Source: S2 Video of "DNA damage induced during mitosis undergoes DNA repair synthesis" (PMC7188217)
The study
The authors use a focused 780 nm femtosecond laser to damage DNA in selected chromosomes of living mitotic cells. They then test which repair factors and DNA synthesis appear at the damage and follow what becomes of the cells.

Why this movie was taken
It belongs to the long-term follow-up of cells damaged in metaphase, anaphase or G1. Here one cell was damaged in metaphase. The text names human U2OS osteosarcoma cells for this experiment. It is a single-panel, greyscale phase-contrast time-lapse with no fluorescent marker. The laser was applied through a 63x objective; follow-up used 20x. Damaged cells were followed for at least 40 h. A file name at top left carries a clock time (first frame 14h43m25s, 2012_04_06); it is partly hidden in the last frame. Frame interval and scale are not given. A white circle and, in the last frame, black outlines are drawn on; the paper does not explain them.

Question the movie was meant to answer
What happens to a cell after one of its chromosomes is laser-damaged in metaphase, and does it divide?

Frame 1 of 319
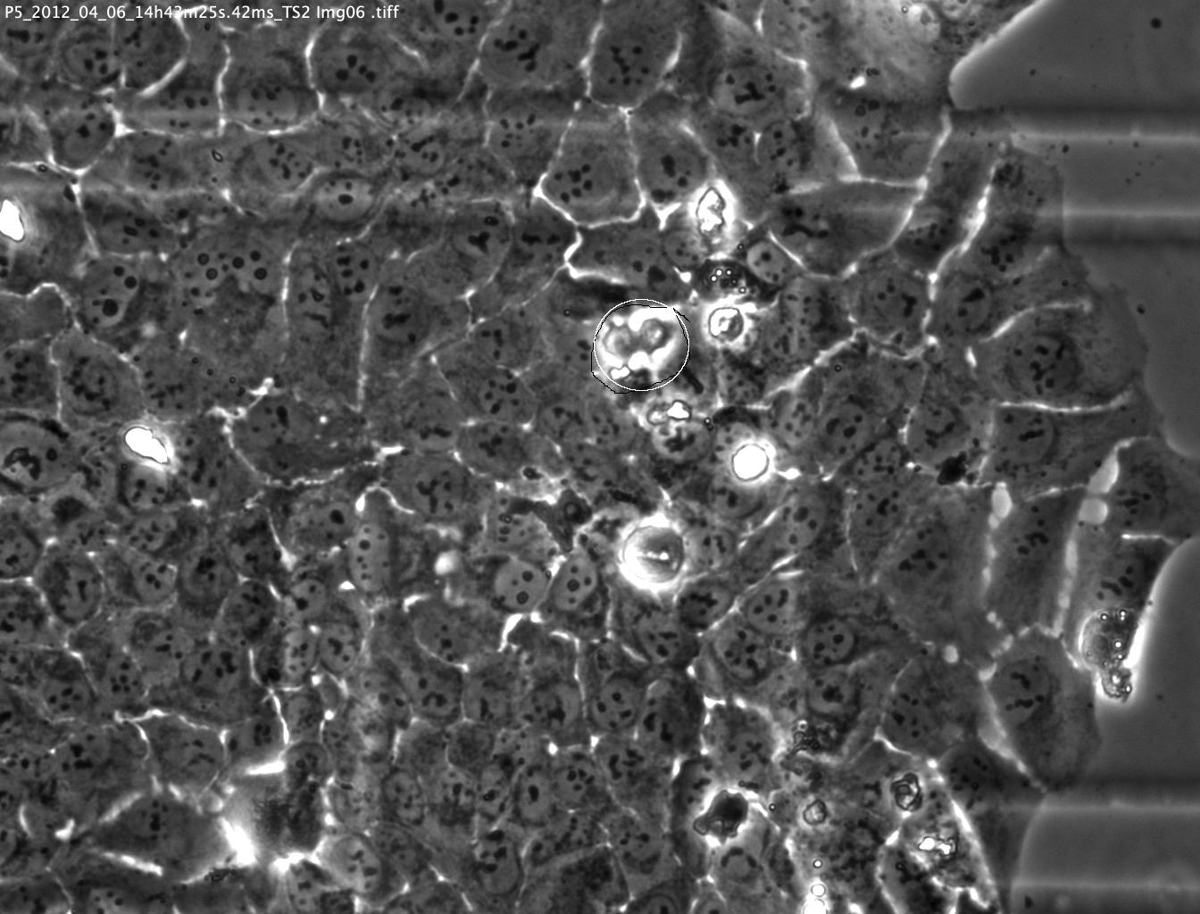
This is a crowded sheet of human U2OS cells, mostly in interphase: they lie flat, with dark nucleoli inside pale nuclei, and reach a free edge at one side. To divide, such a cell rounds up, dissolves its nucleoli, aligns its chromosomes on a spindle, separates the sister chromatids and pinches in two; the daughters then flatten and rebuild their nuclei.

From other work, the spindle checkpoint monitors kinetochore attachment rather than DNA breaks, and mitotic cells restrain parts of the break-repair pathway. A metaphase cell with a broken chromosome may therefore still divide and pass the lesion to its daughters, where p53-dependent arrest or death could follow. The long follow-up tests this.

The circled cell, presumably the irradiated one, is raised and strongly refractile. It has two lobes, each with a darker centre, and bright indentations between them, so it is probably already in late anaphase or cytokinesis, although blebbing in a stressed cell could look similar. A rounded neighbour below it has a narrow bar across its middle, probably a metaphase plate seen edge-on, showing that mitosis proceeds in this sheet. Small, very bright bodies nearby are probably dead or dying cells, so some death occurs outside the circle too. Without a DNA marker, the lesion itself cannot be seen.

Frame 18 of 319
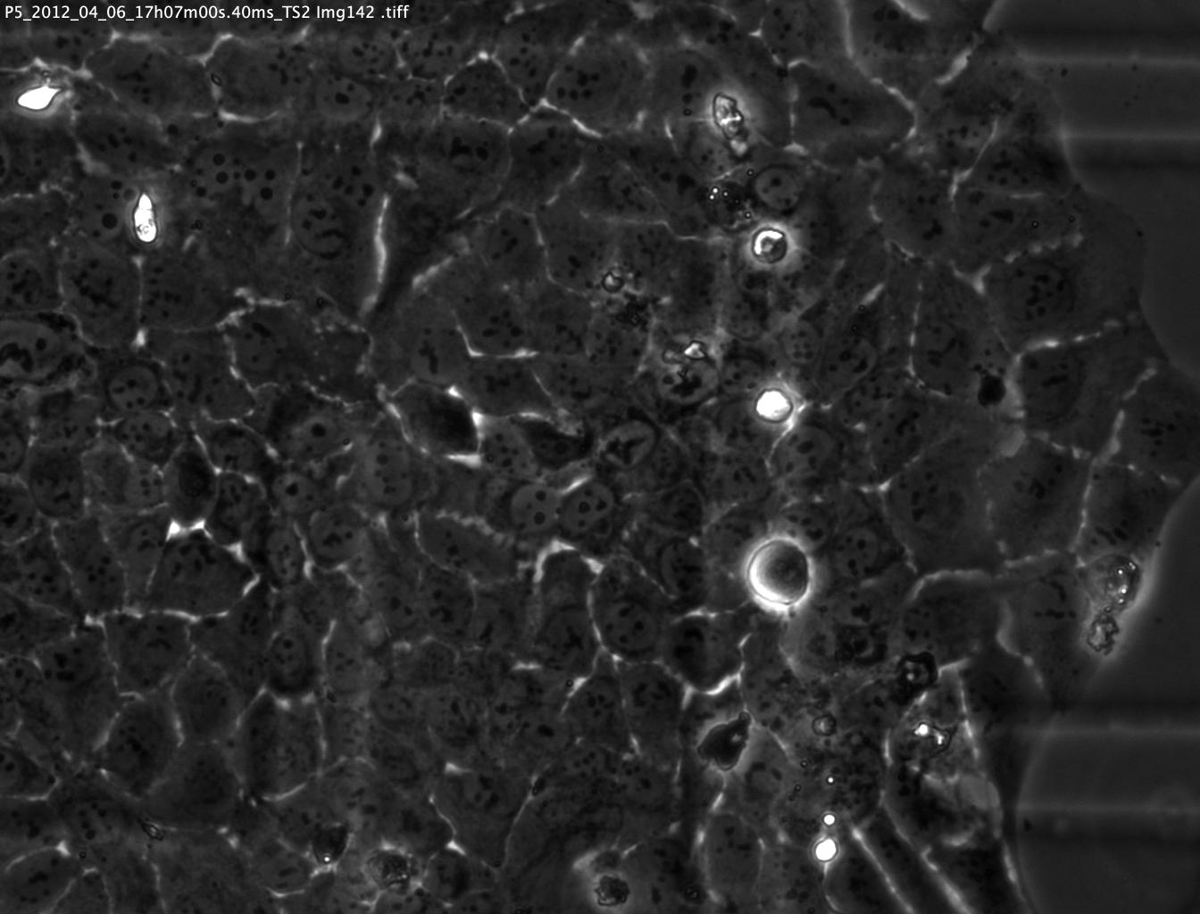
The circled cell has apparently completed division despite its damaged chromosome. Within about 25 minutes its rounded lobes gave way to two darker, thick cells with a bright boundary between them, very probably the daughters. They respread at different speeds. The one that keeps the circle is flat by about 16:00, while its sister, just outside the circle, draws in briefly beside a bright gap near 15:50–15:59 and is still somewhat thick at 17:07. This supports late anaphase or cytokinesis over blebbing from stress, and fits a checkpoint that does not hold cells for DNA breaks: cells past late prophase are reported to be committed to finishing division (PMC4270212). Falling cortical tension and renewed adhesion probably drive the flattening; small granular debris stays at the circled daughter's margin, its origin unclear.

The metaphase neighbour gives a comparison: it elongated and blebbed into two lobes by 15:08, was two cells by 15:34, and these flattened gradually, with nucleoli returning by about 17:00. Daughter spreading thus looks roughly normal in the circled cell, although its metaphase was not seen.

Another cell further down the sheet has rounded up since 16:41, probably entering mitosis. Whether the daughters' nuclei carry unrepaired damage cannot be seen.

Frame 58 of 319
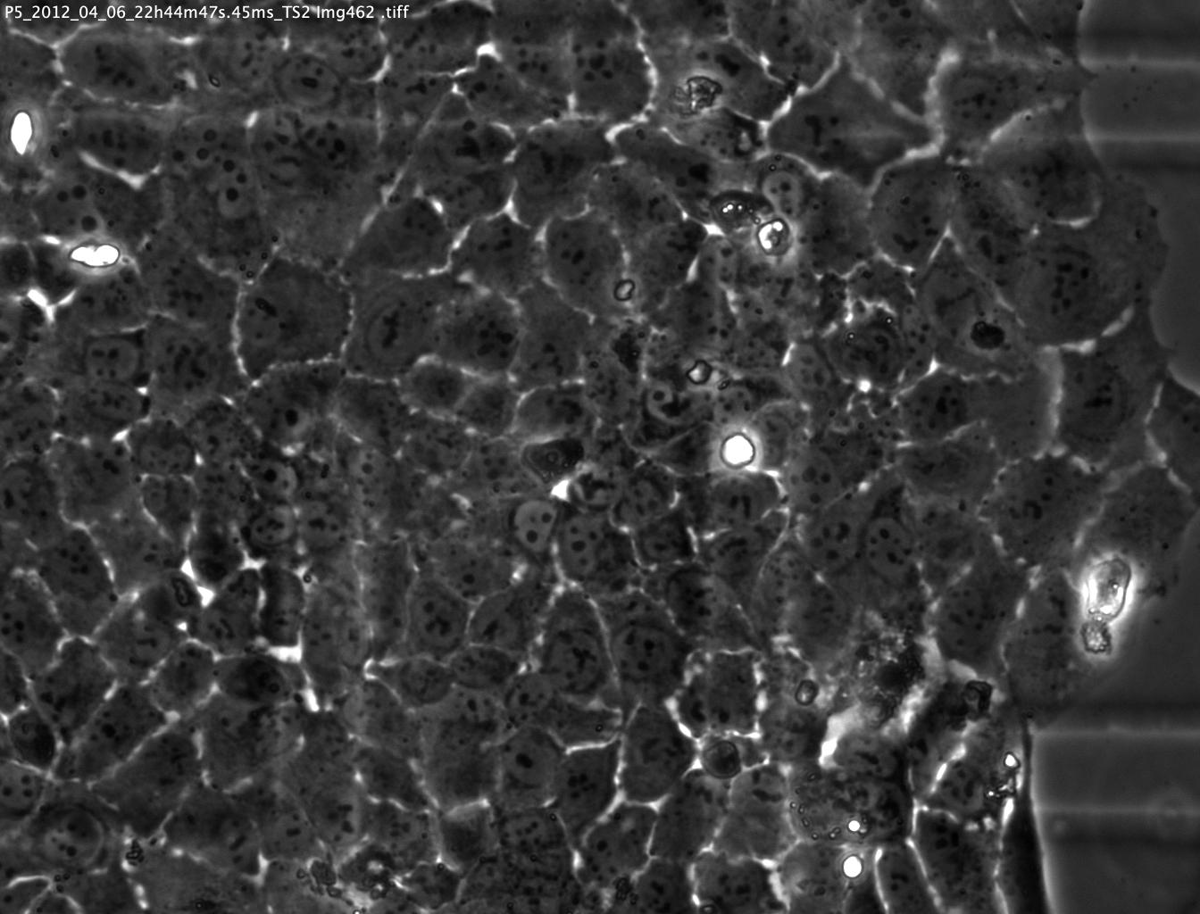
The circled daughter has returned to interphase. The circle, redrawn about every half hour up to 22:36, stays on one flat cell whose nucleoli have reformed, with a refractile piece of debris at its margin. Neither rounding nor death is seen in it, so it has survived almost eight hours after division. Its sister spread beside and below it, outside the circle, where its borders are hard to follow. This is too early to tell G1 arrest from normal growth, since U2OS cycles usually take about a day.

The metaphase neighbour's two daughters also remain side by side and flat, a useful comparison born within the same hour.

The sheet around them keeps cycling. The rounded cell noted at 17:07 was two lobes by 17:15, so it divided. A cell near the free edge was raised and thick at 18:56, became two compact dark cells by 19:55, and had spread by 20:55. Conditions therefore still support mitosis.

Stress is local. Near the lower part of the free edge, cells pull apart from about 20:55, and one thick, dark cell has given way to a granular patch by 22:44, probably contracting or dying. Nearby, a shrunken dark cell has condensed into a round body among its neighbours, perhaps a corpse being engulfed. Neither can be linked to the laser damage.

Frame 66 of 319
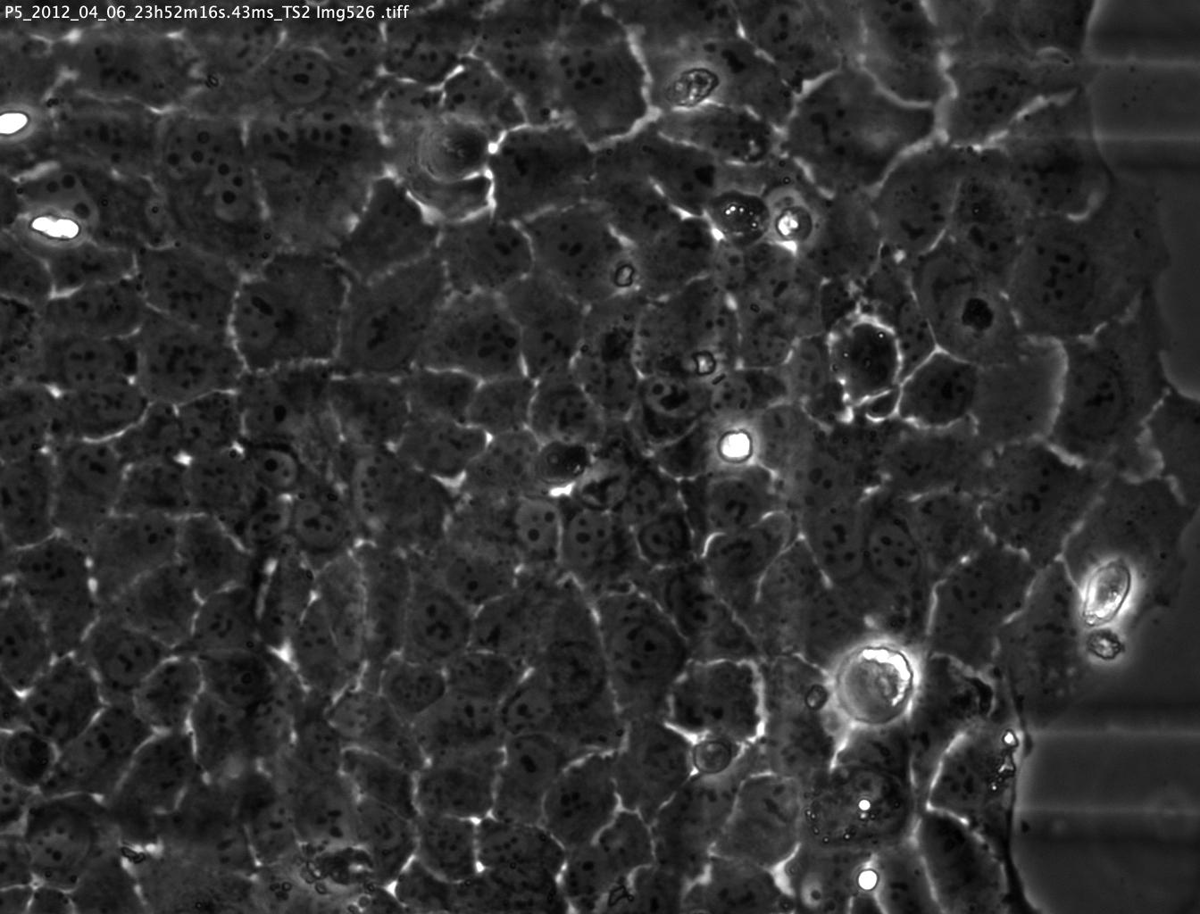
The circled region, which was marked again at 23:10 and 23:43, still holds flat cells with no rounding or collapse. If the presumed daughters are among them, they have survived about nine hours. That remains within a normal U2OS interphase, so continued growth and arrest cannot be separated.

The main change lies elsewhere. The granular cell near the free edge contracts between 22:53 and 23:10, pulling off its neighbours into a bright sphere, then stays round to 23:52. Its interior becomes lopsided, with coarse, refractile material crowded into a crescent beside a smooth, pale part. This supports the dying-cell reading: probably actomyosin contraction and lost adhesion, then a fluid-filled swelling as the membrane fails. Mitotic rounding is less likely, since no metaphase plate appears.

Another cell farther up compacts and darkens gradually as gaps open around it, which could be mitotic entry or early death. A separate cell well away from the free edge rounds from about 23:26 and is dome-shaped by 23:52, possibly entering mitosis.

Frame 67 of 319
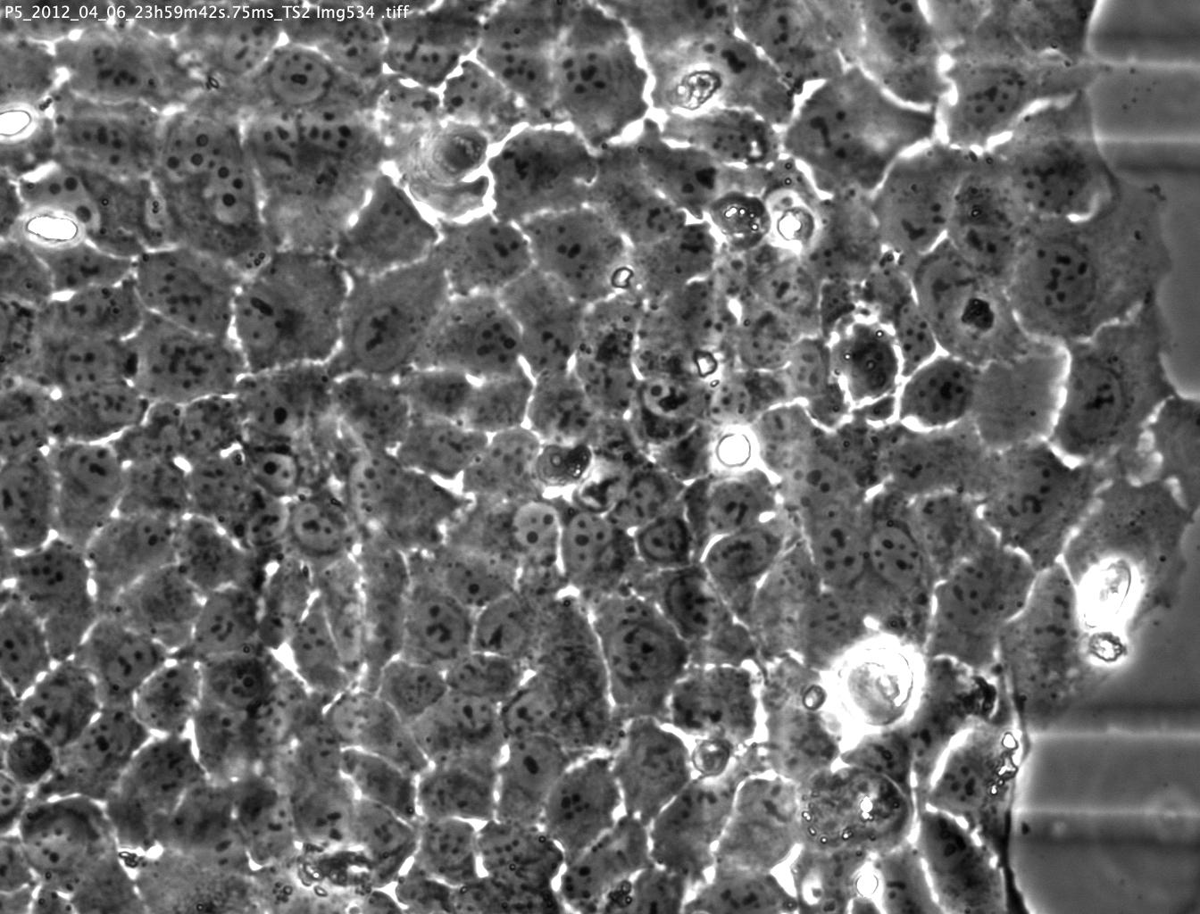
The sheet barely changed over these seven minutes. The jump in brightness also affects the cell-free area, so it comes from the imaging and does not show cells rounding or detaching. Most cells remain flat with distinct nucleoli, as expected in interphase. No circle is drawn, but the circled daughter can still be recognised by the refractile debris at its margin, and it has neither rounded nor collapsed.

The contracted cell near the free edge stays spherical and about the same size, with its coarse contents still off-centre and slightly rearranged. It has neither burst nor respread, and no metaphase plate is visible, so slow death remains more likely than mitosis. My earlier suggestion that its membrane was failing went too far: the outline still looks continuous, and phase contrast cannot show whether it leaks.

The compact, dark cell farther up still has gaps around it, and the dome-shaped cell away from the edge shows no plate or cleavage, so the fate of both remains open.

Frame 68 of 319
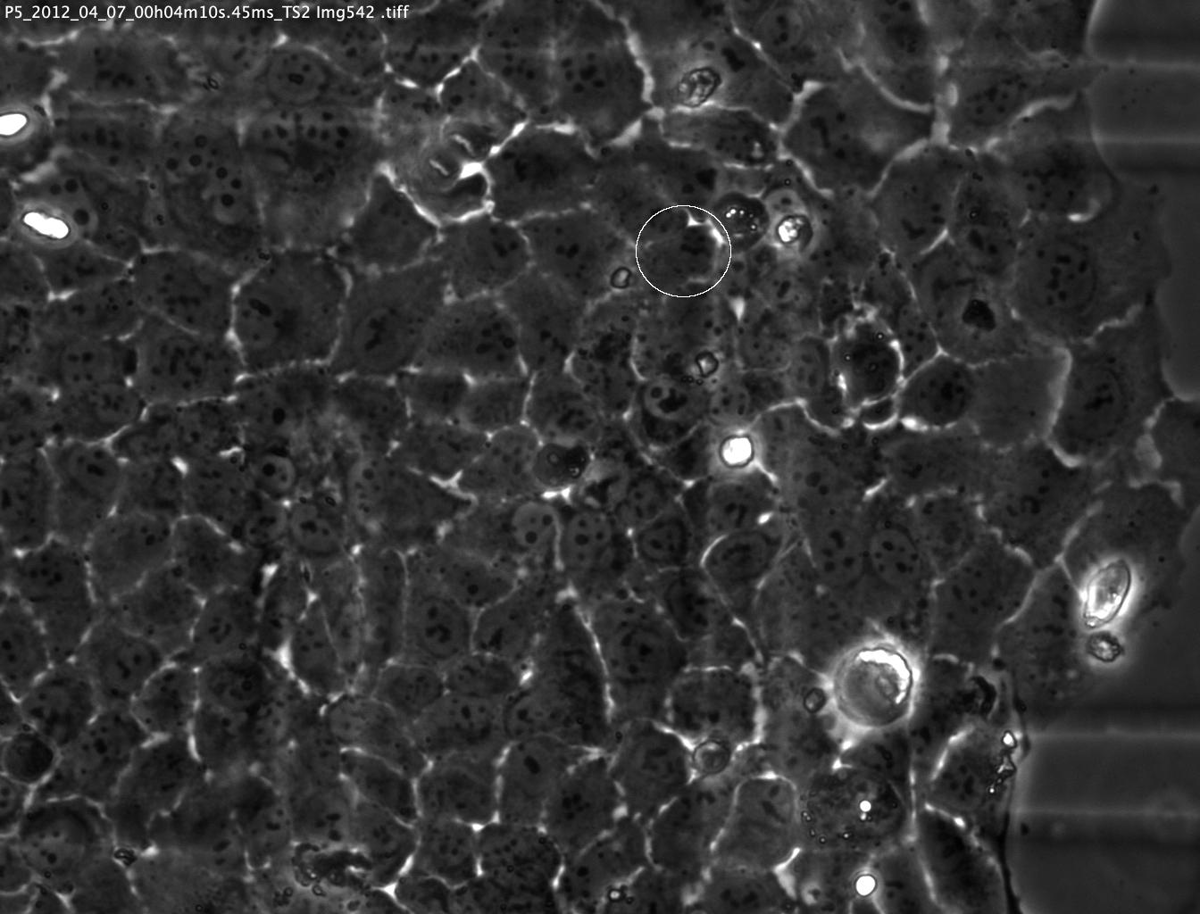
The circled area, marked again at 00:04, still holds flat, dark cells. If the presumed daughters are among them, they remain attached and in interphase a little over nine hours after division. The bright margin on one side of the circle suggests a narrow gap or thickened edge against a neighbour, but neither rounding nor blebbing accompanies it. Arrest and ordinary G1 or S-phase growth still look the same here.

The contracted cell near the free edge keeps its size and continuous outline. With the frame dimmer and focus apparently shifted, its contents show more clearly: coarse, refractile material forms a crescent against one side, leaving the rest smooth and pale. This is probably collapsed cytoplasm beside a large fluid-filled space, which favours slow death over mitosis.

The dome-shaped cell farther into the sheet now shows curved, bright streaks across it. They could mark folding or an early cleavage, but the focus change could also produce them, so division is not established.

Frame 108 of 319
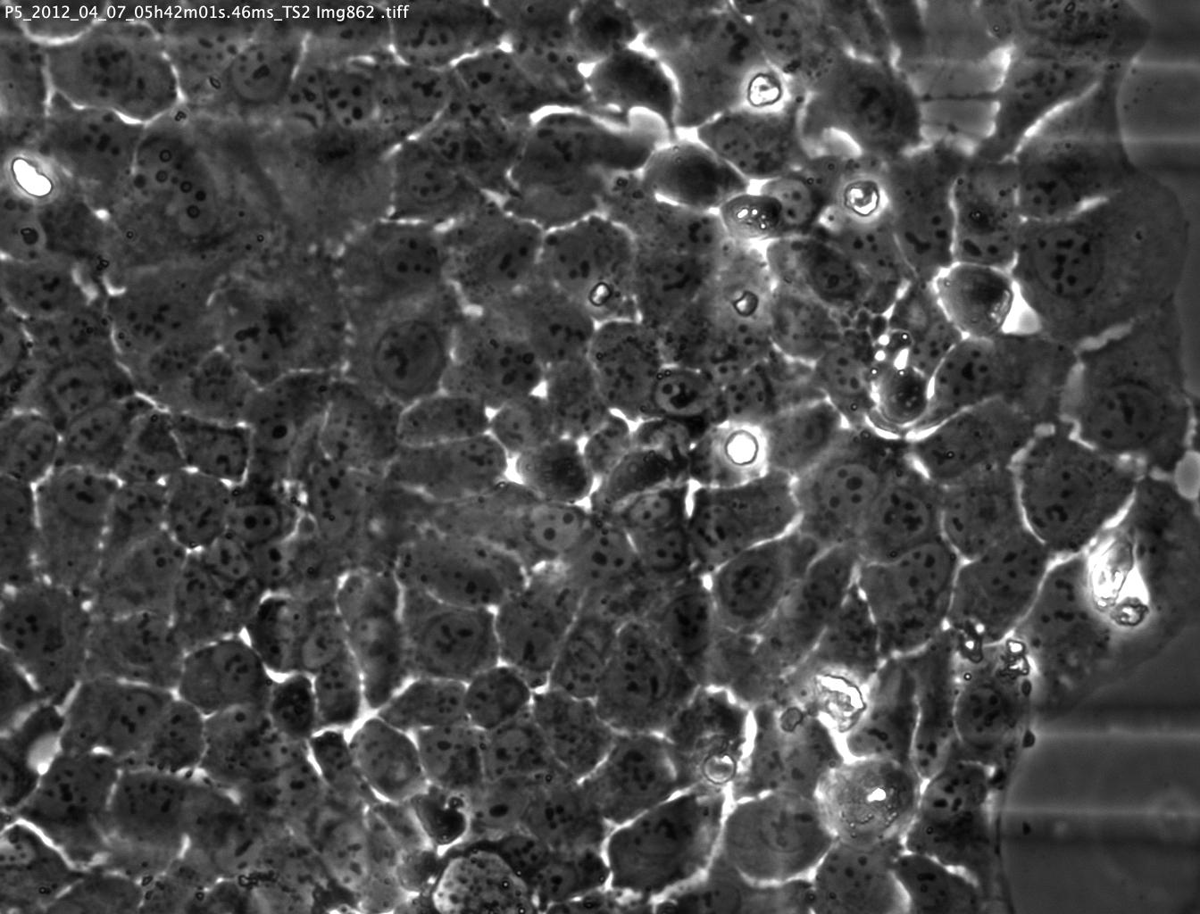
The circled daughter remains in interphase about 15 hours after the movie began. The circle, redrawn at intervals until 05:33, stays on one flat cell whose nucleoli persist while it shifts slowly within the sheet; it neither rounds nor collapses. Slow cycling and arrest still cannot be separated.

The sheet keeps dividing, so a general failure to cycle is unlikely. The dome-shaped cell was already two dark cells by about 00:21, which then spread, favouring division over the focus effect I considered. A cell beyond the circled area is rounded at 04:42, and two thick, dark cells lie there by 05:42, probably new daughters. Toward the free edge, a cell flat at 04:42 is now raised, either entering mitosis or contracting.

The spherical cell near the edge paled but kept its outline until about 01:11, then lost it within some eight minutes, leaving only the refractile clump. So abrupt a loss suggests that the membrane around its fluid-filled part gave way, which supports death. The compact, dark cell farther up also shrank gradually beside bright vesicles as neighbours curved around it, favouring death, perhaps with engulfment, over mitosis.

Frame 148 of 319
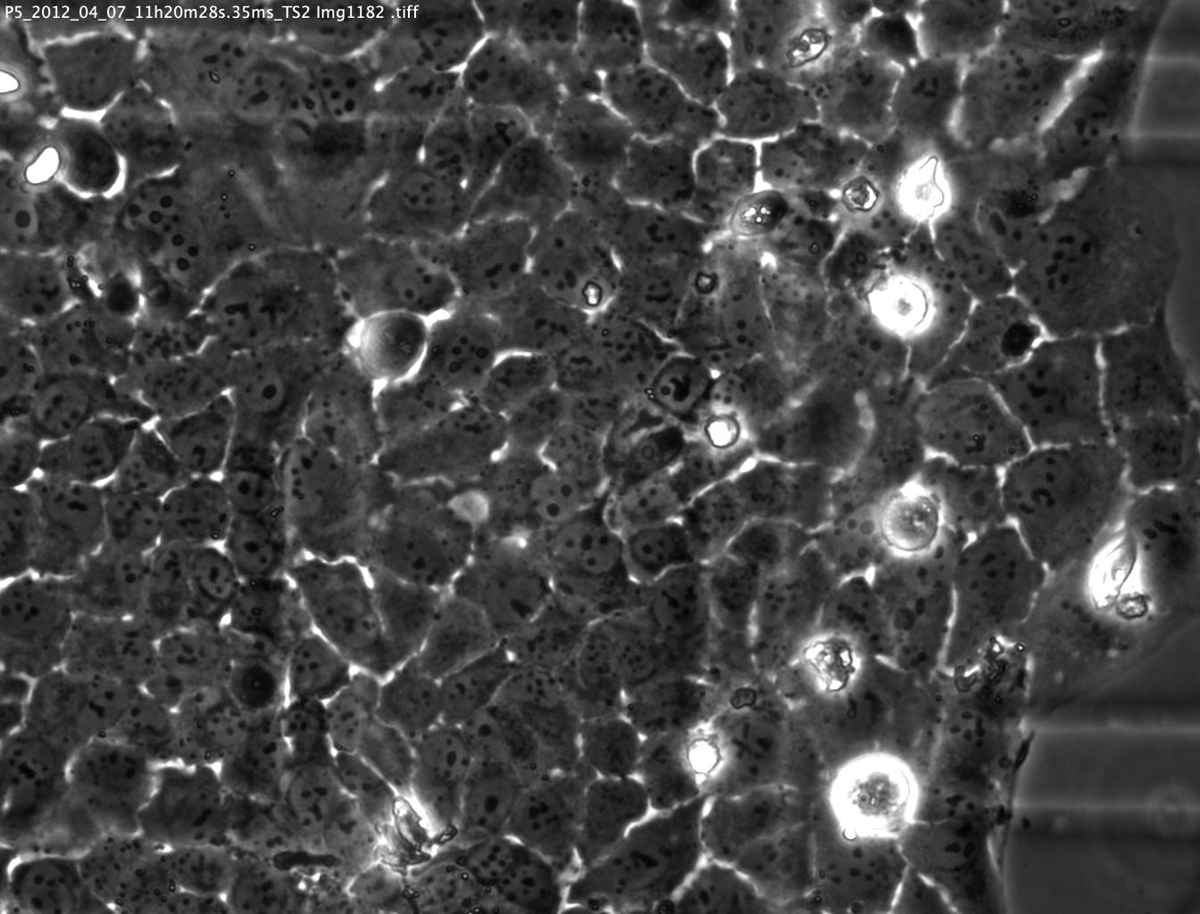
The presumed daughters still seem to be in interphase. The area circled at 06:41, 09:30 and 10:21 holds flat cells with distinct nucleoli, and nothing there rounds by 11:20. About 20 hours after division they are nearing the typical U2OS cycle length, so continued delay would begin to suggest slowing or arrest.

Neighbours still divide. A cell at the free edge is round at 08:31, has given way to compact, dark cells by 09:30 and has spread by 10:21. An interior cell has domed by 11:20, perhaps entering mitosis.

Death also continues. The compact cell beside vesicles gave way to a bright sphere by 06:41, which persists almost five hours without cleaving. That favours death or prolonged mitotic arrest, and its raised form weakens my engulfment suggestion. Another cell, flat and dark at 09:30, contracts by 10:21 into an irregular, refractile body by 11:20, probably dying. The large granular cell near the lower edge rounds up more slowly, probably losing adhesion. None can be tied to the laser.

